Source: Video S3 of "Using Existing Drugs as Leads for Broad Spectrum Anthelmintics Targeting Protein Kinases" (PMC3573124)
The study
The authors classify protein kinases shared by nematode species, link them to compounds in DrugBank known to bind related kinases, and test 35 of these compounds on the free-living nematode Caenorhabditis elegans, then some of them on parasitic nematodes.

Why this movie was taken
It is one of a few example recordings from the C. elegans screen, alongside a control (Video S1) and other compounds. The worms here were exposed to compound 6, staurosporine, a kinase inhibitor that is not specific to one kinase; the selected C. elegans videos were taken at 20 ppm, the top dose. In the screen, about 20 first-stage (L1) larvae were put in a microtiter well with 50 µl of growth medium, 1% E. coli and compound dissolved in DMSO. Motility was compared with DMSO-only wells at 48 h, and movement and shape were checked by eye at 72 h. No fluorescent marker is described. Single panel; the strain, time after treatment, frame interval and scale are not given.

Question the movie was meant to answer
How do the worms move and look when exposed to this compound?

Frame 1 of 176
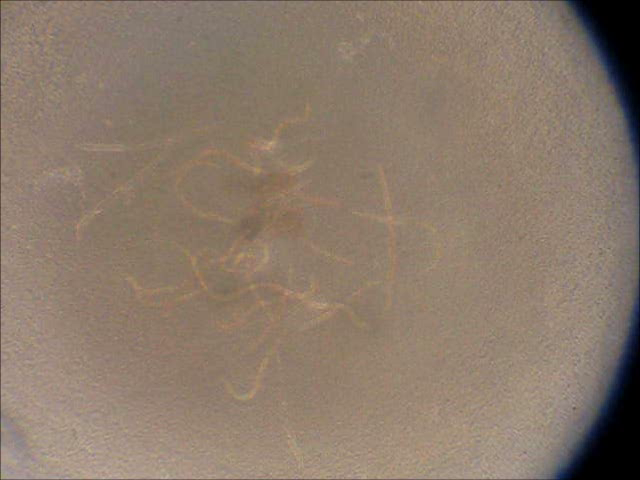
These are *C. elegans* in a microtiter well, each a slim tube of cuticle and epidermis around a gut, with four quadrants of body-wall muscle. Excitatory cholinergic motor neurons contract one side while inhibitory GABAergic neurons relax the other, so bends alternate between dorsal and ventral and travel along the body; in liquid, healthy worms thrash this way in bouts, alternating with rests in which they hold a sharply bent posture [PMC7478975]. Kinases tune several steps, including transmitter release (worm protein kinase C supports neuropeptide secretion [PMC7255862]), muscle and neuronal excitability, and the growth and molting that carry an L1 toward adulthood. Staurosporine competes with ATP in many kinases, so any defect here could arise in nerve, muscle, feeding or development, and the movie alone cannot assign it to one target.

At this moment the worms hold varied postures: several carry shallow S-waves or a hooked end, one arcs in a wide curve, and a few lie nearly straight. The curved bodies show uneven muscle shortening along their length or bends left from earlier movement; straight ones could be paralysed or simply between bends. At the edge of the group, a few pale, straight outlines with paired walls look empty and are probably cast cuticles or dead worms. Many worms overlap around dark clumps, probably bacteria or debris, and none shows an obvious gross deformity at this resolution. One frame cannot show who is moving; the test is whether bends alternate and propagate.

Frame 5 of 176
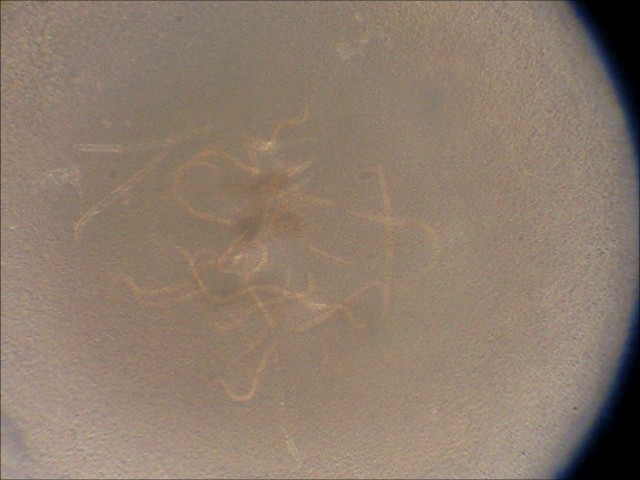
The worms essentially hold their postures over this short interval: no bend visibly reverses or travels along a body. The hooked worm keeps its hook, the widely arced worm its curve, and the long straight worm stays straight. The slight displacements are small and partly shared across the field, so they do not demonstrate muscle-driven swimming; the clearer outlines of some overlapping bodies come from improving image quality.

Holding a bend means that the body-wall muscles or the stiff, pressurized body are keeping one side shorter than the other without the usual switch to the opposite side. That would fit weakened motor output or muscle response under staurosporine, but a pause would look the same. A healthy worm in liquid typically completes one to two thrashes per second, so if these few frames span only a fraction of a second, stillness here is weak evidence. Lasting stillness across many worms would be more telling.

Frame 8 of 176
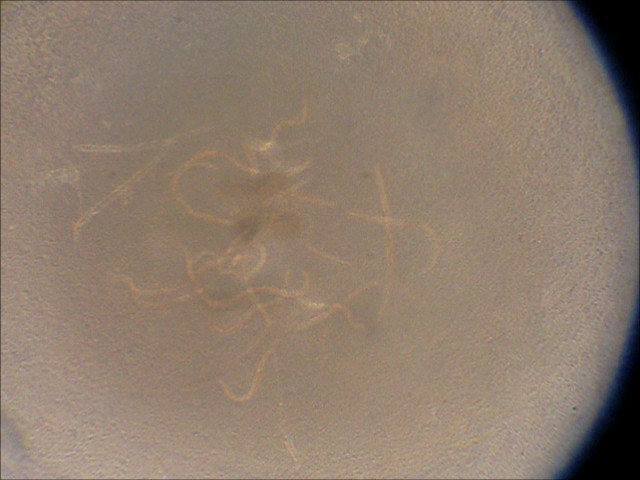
At least one worm is now clearly bending under its own power, so the group is not completely paralysed. In the lower tangle, the worm that runs beneath the clump swings one free end, which had slanted outward, progressively upright. Its neighbouring bend below the clump also sags deeper, by about half a body width, and a short projecting end on the other side of the same tangle, probably this worm's other end, curls more. The hooked and widely arced worms keep their shapes, so fluid drift or a moving plate would not explain changes confined to one body. The long straight worm barely changes, except that its lower end perhaps begins to turn inward.

Such a swing needs muscle on one side to shorten while the opposite side lengthens, so some motor neuron output and muscle contraction survive in this worm, and more than its tip is involved. No complete wave is seen crossing the body, unlike the whole-body thrash expected of a healthy swimmer. Staurosporine may be weakening the rhythm or its spread, but entanglement or the short interval could also explain this. Head and tail cannot be told apart here.

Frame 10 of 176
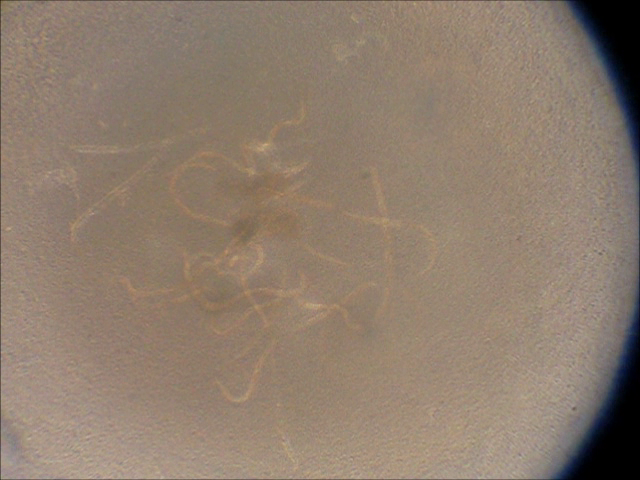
Motor activity persists in the lower tangle. The outermost free end there, which had slanted away from the clump, swings to a steeper, more upright angle, and the bend just beneath the clump sags a little further. Both changes remain after the shared drift of the field is allowed for, so muscle shortening on the side facing the clump is a better explanation than flow or plate movement. A fainter rounded bend below this body also seems to open, which would require its shortened side to lengthen again, although overlapping bodies make this less certain.

A second animal may be starting to move: the upper end of the long straight worm tips slightly toward the group and its lower part begins to bow and turn in, by less than a body width. The hooked and widely arced worms keep their shapes as they shift together, so their displacement is passive. The contrast suggests that some motor neurons can still drive muscle, without producing an obvious travelling thrash in most animals. That would fit kinase inhibition reducing how often or how far bends spread, but brief pauses and entanglement remain possible explanations.

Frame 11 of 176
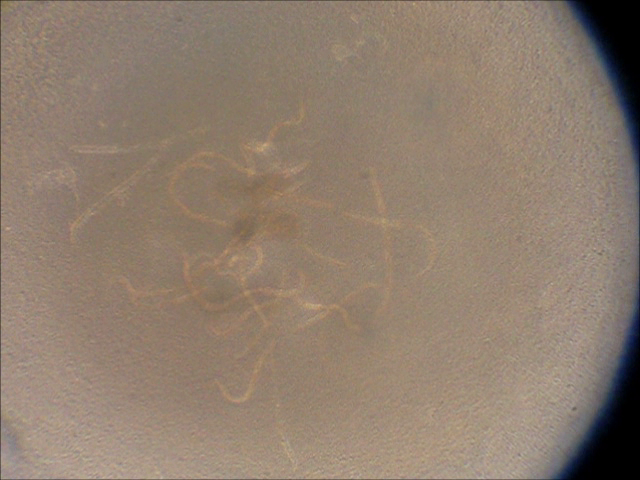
Most worms generate no clear new bend over this single step. The hooked and widely arced animals keep their curvature, as does the worm curved at the far side of the group, so their body-wall muscles are not driving a visible dorsal-ventral reversal. The long worm's slight bow, with its lower end turning inward, may deepen a little, but the change in one step is very small.

In the tangle, the outermost free end stays upright with no change large enough to call a bend in either direction, while the bend below the clump deepens only marginally. Beside the lower clump, one body reads as a smooth, continuous U, but sharper detail could account for this as well as a deepening bend.

This adds little evidence about staurosporine: weak, local motor output remains plausible, but one frame step is too short to separate it from a pause.

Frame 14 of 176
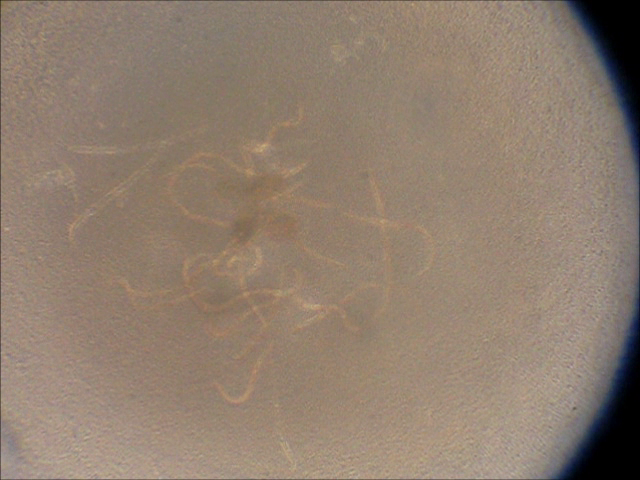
The outermost free end in the lower tangle appears to bend again, this time toward the clump. It stood upright at the start of the interval. Its tip now rounds over inward, although an overlapping neighbour could make the loop look more closed than it is. The body beneath the clump sags slightly further, and the worm's probable other end, beyond the crest in mid-body, also curls a little more. Muscle on the side facing the clump is therefore shortening near both ends, while the crest between them still bends the other way.

This worm's local motor neurons and muscles still work, but its bends grow slowly and none sweeps quickly along the body. The long worm also shows a faint bow: its upper end lies slightly closer to the group than before and its lower end turns in, so it too retains some one-sided muscle activity. The hooked and widely arced worms keep their curvature, as does the worm curved at the far side of the group. Staurosporine probably leaves some local contraction intact while reducing coordinated thrashing, but entanglement or a pause could give the same pattern.

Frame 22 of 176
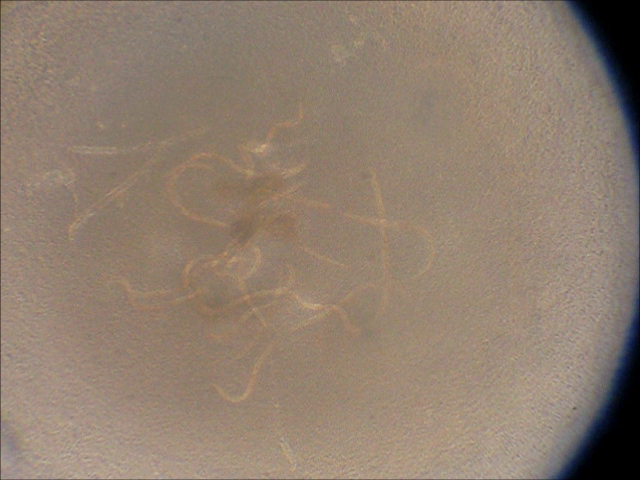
The active worm in the lower tangle bends more deeply along much of its body. Its far end moves inward beside a shorter projecting neighbour and curls toward the clump, while the end bent over in the last note stays rounded inward. Between them the bend beneath the clump sags further, and the crest in mid-body flattens to nearly straight. The muscle that had been shortened on the outer side of that crest must therefore be lengthening as the inner side takes up tension, so this is a slow spread of one bend along the body and not activity of the tip alone.

The fainter rounded bend below the clump looks shallower and dimmer, so that worm may be relaxing its shortened side or tilting out of focus. The long worm eases partly back from its faint bow. The hooked worm begins to open its hook by several degrees, which needs its shortened side to lengthen through relaxation, recoil or opposing contraction. The widely arced worm keeps its shape, and no rapid wave crosses any body.

Slow bending that spreads without a quick return points to muscle that can still contract but a rhythm that is slow and rarely repeats. Staurosporine could cause this by weakening motor neuron output or excitability, though neighbours pressing on the ends could also restrict them.

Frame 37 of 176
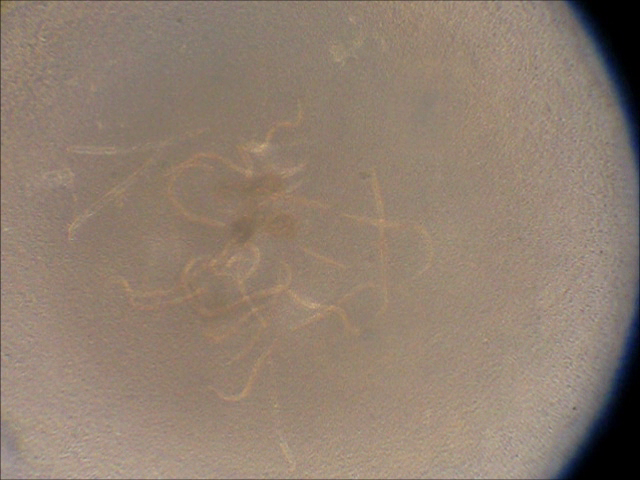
The active worm in the lower tangle mostly pauses in a deep bend, with only its far end still curling. That end finishes as a smooth hook with its tip turned toward the clump, continuous with the body running below the clump. The lower bend hardly moves and the mid-body stays flattened, so muscle near this end shortens slightly while the rest holds. Its opposite end stays rounded inward, so both ends now bend toward the clump. The fainter rounded bend below the clump is visible again with much the same form, so its earlier fading was probably not muscle relaxation.

The hooked worm's opening slows but does not reverse, and the widely arced worm keeps its broad curve. The long worm is nearly straight again apart from a small inward hook at its lower end, so its earlier faint bow was reversible.

One flexing end among many slow or still bodies favours suppressed locomotion over chance pauses. Staurosporine probably spares some local contraction while reducing motor drive or its spread along the body, but the unknown frame interval leaves the degree of slowing unproven, and healthy worms also rest in liquid.

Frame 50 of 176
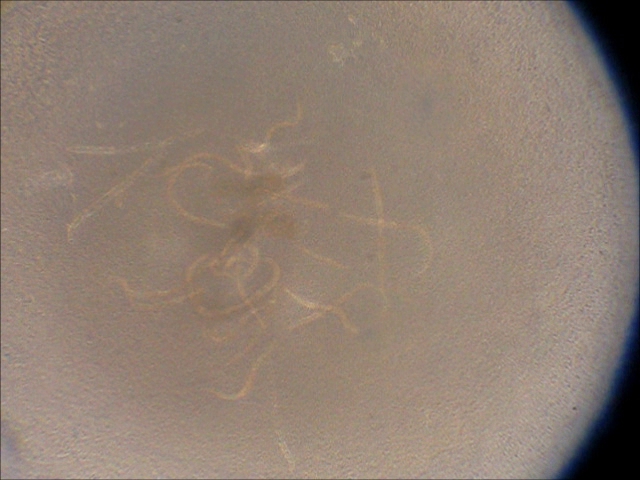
The active worm in the lower tangle deepens its bend in one slow, sustained contraction instead of thrashing. Its far end, upright with only a slight hook at the start, curls steadily toward the clump. The sharper turn behind it rounds out, so both ends and the body running below the clump now form one broad C. This part of the body also draws away from the neighbouring worm it had been touching, while that neighbour keeps its place and shape, which argues against drift.

Muscle on the inner side is now shortening along almost the whole length. In mid-body, where the first frames showed a crest, the curvature has changed sign and gently follows the C. Local switching between sides therefore survives, but it has taken tens of frames and has not been followed by a return bend. Staurosporine may leave muscle able to contract while slowing or weakening the alternation between dorsal and ventral motor output, though slow coiling against neighbours could look similar.

The hooked worm opens further, by about 10 degrees in this interval, so it is slowly lengthening its shortened side. The widely arced and long straight worms keep nearly the same shape, which fits a general loss of vigorous swimming.

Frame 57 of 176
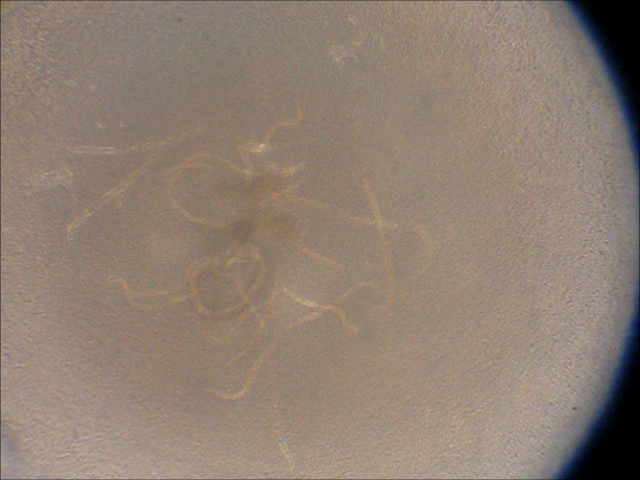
A second worm is now clearly bending, so the loss of movement is less complete than the still postures suggested. The long worm, after its faint earlier bow, bows farther and on the same side: its upper end swings inward by slightly more than a body width within a few frames and its lower end curves back toward the group, leaving a shallow arc open to the clump. The worm crossing it barely shifts, so drift cannot explain this. Muscle must be shortening along much of its inner side, so its near-straightness was not irreversible paralysis, and two bends toward one side separated by tens of frames look like sparse, slow activity and not a swimming stroke.

In the lower tangle, the active worm tightens its broad C. The outer limb moves steadily inward and the free end curls farther over, toward a nearly closed ring. This is the same bend deepening, with no return to the other side.

Both animals bend slowly, so contraction survives while repeated alternation remains unseen. Staurosporine may be slowing the motor rhythm rather than abolishing it, although the unknown frame interval limits any claim about speed. The hooked worm keeps opening gradually, and the widely arced worm largely holds its shape.

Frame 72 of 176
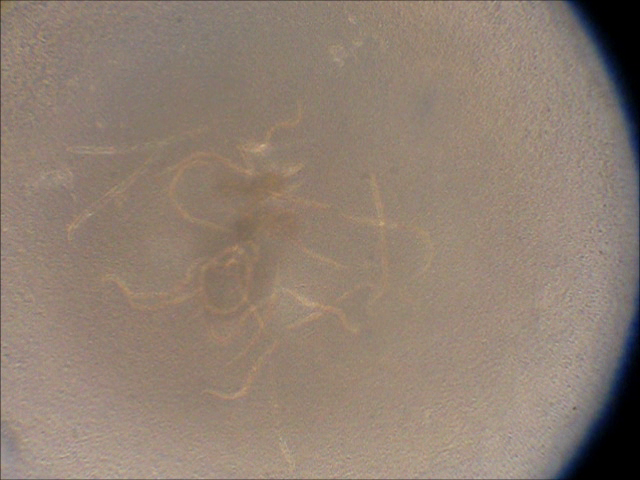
The same one-sided contractions continue, so motor output is sparser and slower than swimming rather than absent. In the lower tangle, the active worm draws its two limbs together into a narrower, almost closed ring, mostly early in the interval, then holds it. Muscle on the inner side has shortened further, with no return to the opposite side.

The long worm curls its lower end into a hook toward the group while its upper part swings back. Its bend therefore seems to shift along the body, a hint that activation can spread, though one slow shift is not a repeating wave. Beyond the tangle another worm's tip flexes slightly outward. The hooked worm continues to open.

The worm with the wide arc begins to loosen too. Its lower limb swings away from its starting line, and its upper tip, which had curled inside the arc under a crossing neighbour, uncurls. Its shortened side must be lengthening, so this long-held curve was not rigid paralysis.

Staurosporine probably slows or disrupts rhythmic alternation while sparing contraction, but crowding may also hold the ring closed.

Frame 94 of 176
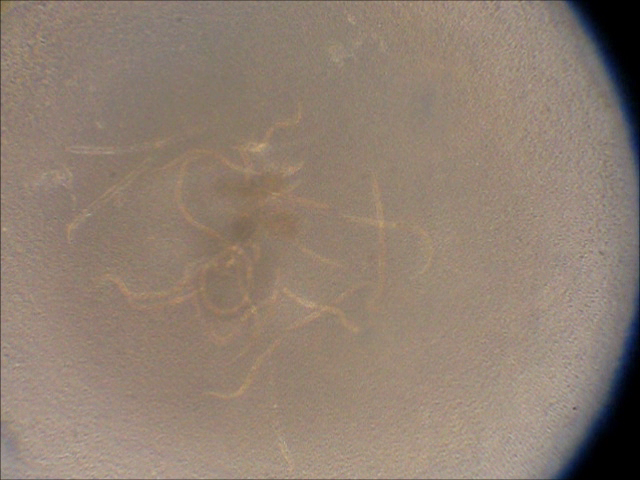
The widely arced worm, which had only begun to loosen, now clearly changes shape, so its curve was a held posture and not rigid paralysis. Its round outer bend flattens and moves inward by about a body width while the limb below it straightens into a diagonal toward the lower clump. Most neighbouring bodies barely move, which argues against drift. Uncurling requires the shortened inner side to lengthen, through relaxation, opposing contraction or elastic recoil. The change builds gradually and produces no opposite bend.

In the lower tangle, the ring-shaped worm stays closed. Just outside it, a short free end curls upward early in the interval. Soon afterward, the kinked segment beneath the ring rounds and then fades, possibly because the same worm has repositioned or left focus. The hooked worm opens a little more, and the long worm straightens further above while keeping its lower hook.

More worms thus retain active or reversible bending, but each acts slowly and separately. Staurosporine probably weakens the rhythm more than contraction itself, though nerve and muscle effects remain inseparable here.

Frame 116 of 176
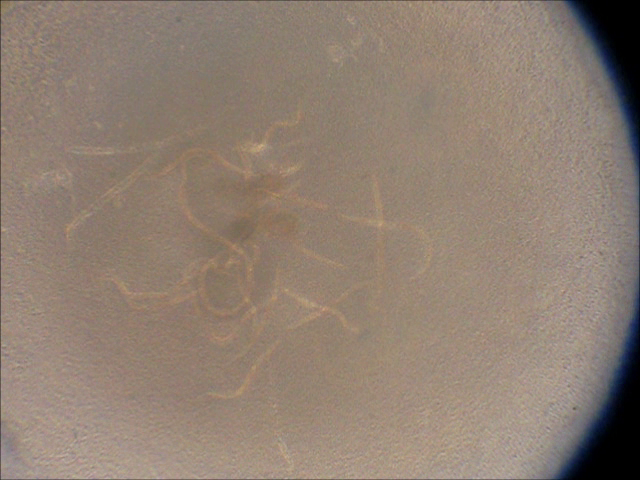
The worm with the wide arc continues its slow uncurling and still makes no opposite bend. Its outer curve moves inward and its lower limb straightens into a longer diagonal reaching the ring-shaped worm, so the once-shortened side keeps lengthening. That limb now meets the upper stretch at a sharp corner, and the upper stretch runs on past it, so the "arc" is two overlapping worms, only one of which is clearly moving. The gradual pace suits relaxation or weak opposing contraction better than a swimming stroke.

The ring stays closed, which implies sustained one-sided muscle tone or restraint by neighbours. The rounded U beneath it, a separate bend from the kinked segment that faded, has been present throughout and only becomes clearer, so it shows a held posture. The long worm keeps its lower hook until the end of the interval. The hooked worm flattens slightly more.

Most other worms hold their postures. Staurosporine probably leaves muscle able to change length while motor rhythm is rare and slow, though this well alone cannot attribute that to the drug.

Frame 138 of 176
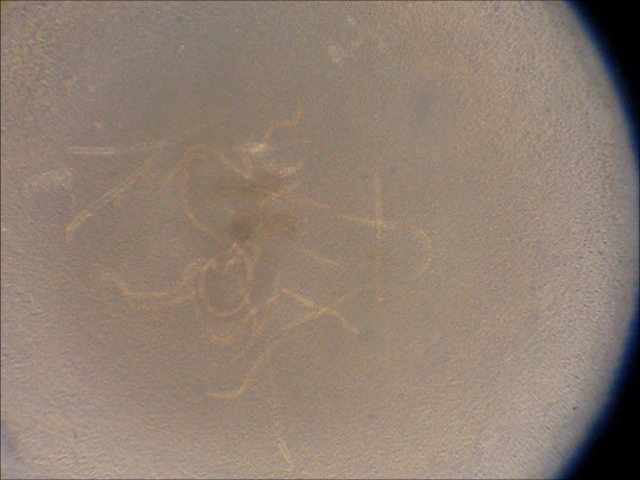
The long worm at the edge of the group makes the clearest movement, opening its lower hook early in the interval and then lying almost straight to its tip. The straightening takes only a few frames, faster than the neighbouring uncurling. The shortened side there must have lengthened again, so that bend was reversible, although no opposite bend followed. Its tip then shows as a compact bright point and the visible body looks slightly shorter, so this end may also have tilted toward or away from the viewer. Beyond the lower tangle, another worm's bowed end settles slightly, but its small shift could partly reflect tilt.

Elsewhere motor output has nearly subsided. The ring-shaped worm stays nearly closed, the limb descending from the wide arc shows little further uncurling, and the hooked worm reaches its flattest posture. Sustained muscle tone, slack muscle in a stiff body, or pressure from neighbours could each hold these shapes.

None sends a repeated wave along its length. Staurosporine is probably limiting rhythmic motor drive, with relaxation or elastic recoil explaining the straightening as well as active contraction would; this movie alone cannot separate neural from muscular effects.

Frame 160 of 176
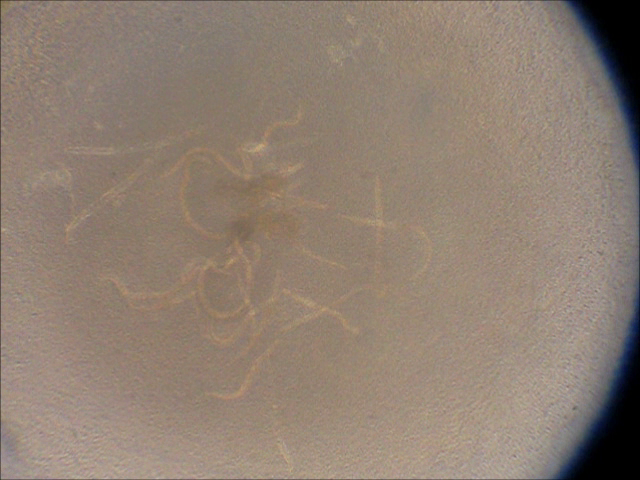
The worm with the wide arc bends again. Its descending limb, which had straightened into a diagonal, bows back into a smooth curve, and its lower end swings inward to run along the lower clump instead of reaching the ring-shaped worm. The change builds gradually, mostly in the middle of the interval, and persists while the neighbours barely move, so drift is unlikely. Its inner side has shortened a second time, which weakens the idea that its uncurling was just passive loss of tone: motor neurons can probably still re-excite this muscle.

The hooked worm also turns around: after its long, slow opening, its tip curls back by several degrees toward the side of its original hook. Both worms re-bend toward the side they had relaxed from, so these are slow cycles of curling and uncurling, not dorsal-ventral alternation. The ring stays nearly closed, and most other bodies hold their curvature.

Staurosporine is probably leaving muscle contractile while drive to it becomes sparse and slow, but without the frame interval the degree of slowing cannot be fixed.

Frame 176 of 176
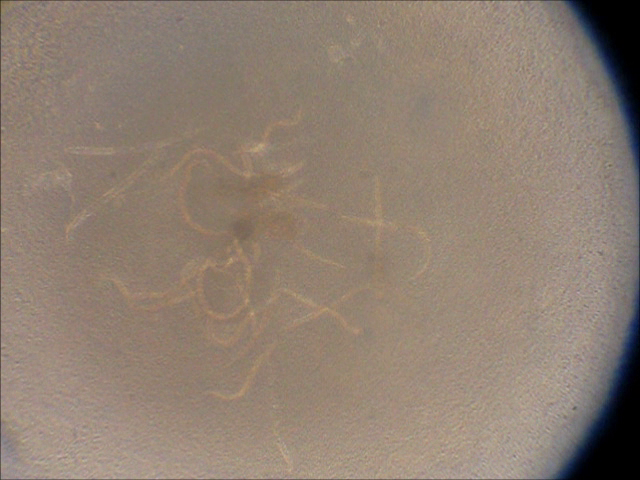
The worm in the wide arc and the hooked worm each make a further small, slow bend, while nearly all the others hold their postures. The arced worm's upper end rounds inward beneath the stretch it seemed to join and reads as a separate tip, which fits two worms crossing, with only the descending one clearly moving. Its lower part keeps the curve it regained, so muscle on the inner side stays shortened, or slack muscle leaves the bend in place, and no opposite bend follows. The hooked worm continues to re-curl slightly. The ring-shaped worm stays nearly closed.

Across the movie, several worms bend or straighten reversibly, and one reversed the curvature of its mid-body once, yet none shows sustained dorsal-ventral alternation travelling along the body. That points to strongly reduced locomotion without complete paralysis, and no gross deformity is clear at this resolution. Staurosporine probably disrupts motor rhythm or excitability through several kinases, but poor feeding or general toxicity could also leave worms this sluggish.

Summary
*C. elegans* swims by alternately contracting dorsal and ventral body-wall muscle, with motor neurons passing each bend along the body. In these staurosporine-treated worms, that output was sparse and slow. One worm in the lower tangle bent both ends toward the clump and flattened its mid-body crest by frame 22, paused, formed a broad C by 50, and by about 72 was an almost closed ring, held to frame 176. The long worm bowed faintly around frames 7 to 14 and recovered, bowed more strongly toward the same side from about 53, hooked its lower end by 72 and straightened near 120. The hooked worm kept its hook to about frame 14, opened it by roughly 40 degrees by 138, then re-curled by about 12 degrees. The descending worm of the wide arc loosened from about 60 to 72, uncurled to about 116 and bent again by 160. Muscle could still change length, but no sustained travelling thrash appeared. Staurosporine probably weakens rhythmic drive, though nerve, muscle and general toxicity cannot be separated.

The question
The movie largely answers this. The worms are sluggish but not all paralysed: most keep straight, arced or hooked postures, and at least four bend slowly and independently. The study's control recording looks very different. Over 10 frames its worms lose most of their posture (image correlation about 0.3, against about 0.85 for debris beside them), while here the correlation stays near 0.9, a comparison that assumes similar frame rates. Healthy worms also rest in liquid [PMC7478975], but so many slow animals at once makes chance rest unlikely. Bodies look slender, without obvious swelling or breakage, but resolution and overlap hide finer defects. With no stated frame interval, scale or treatment time, the movie cannot give a thrash rate or an absolute size.

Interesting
1. The ring-shaped worm stays closed from about frame 72. This could mean sustained one-sided muscle tone, from excess acetylcholine or too little GABA inhibition, restraint by neighbours, or rest, since resting worms in liquid hold a sharp bend. I am confident of the posture, not the cause. Isolating treated worms and imaging muscle calcium on both sides would test it.

2. That worm's mid-body passes from a crest in the first frames, through nearly straight at 22, to gentle opposite curvature by 50, as the bend spreads toward its far end. Local side-switching and slow spread of a bend therefore seem to survive. Confidence is moderate because bodies overlap. Tracking single worms' midlines at a known frame rate would settle it.

3. The control well holds thick worms with darkly filled guts as well as slim ones, whereas every worm here is slim. Staurosporine may have slowed growth and prevented a next generation, directly or through poor feeding, but magnification and age could differ. A few pale, empty-looking outlines at the edge of the group never move and are probably cast cuticles or dead worms. Measuring body length with a scale bar at matched ages, and testing the outlines for living tissue, would distinguish these.

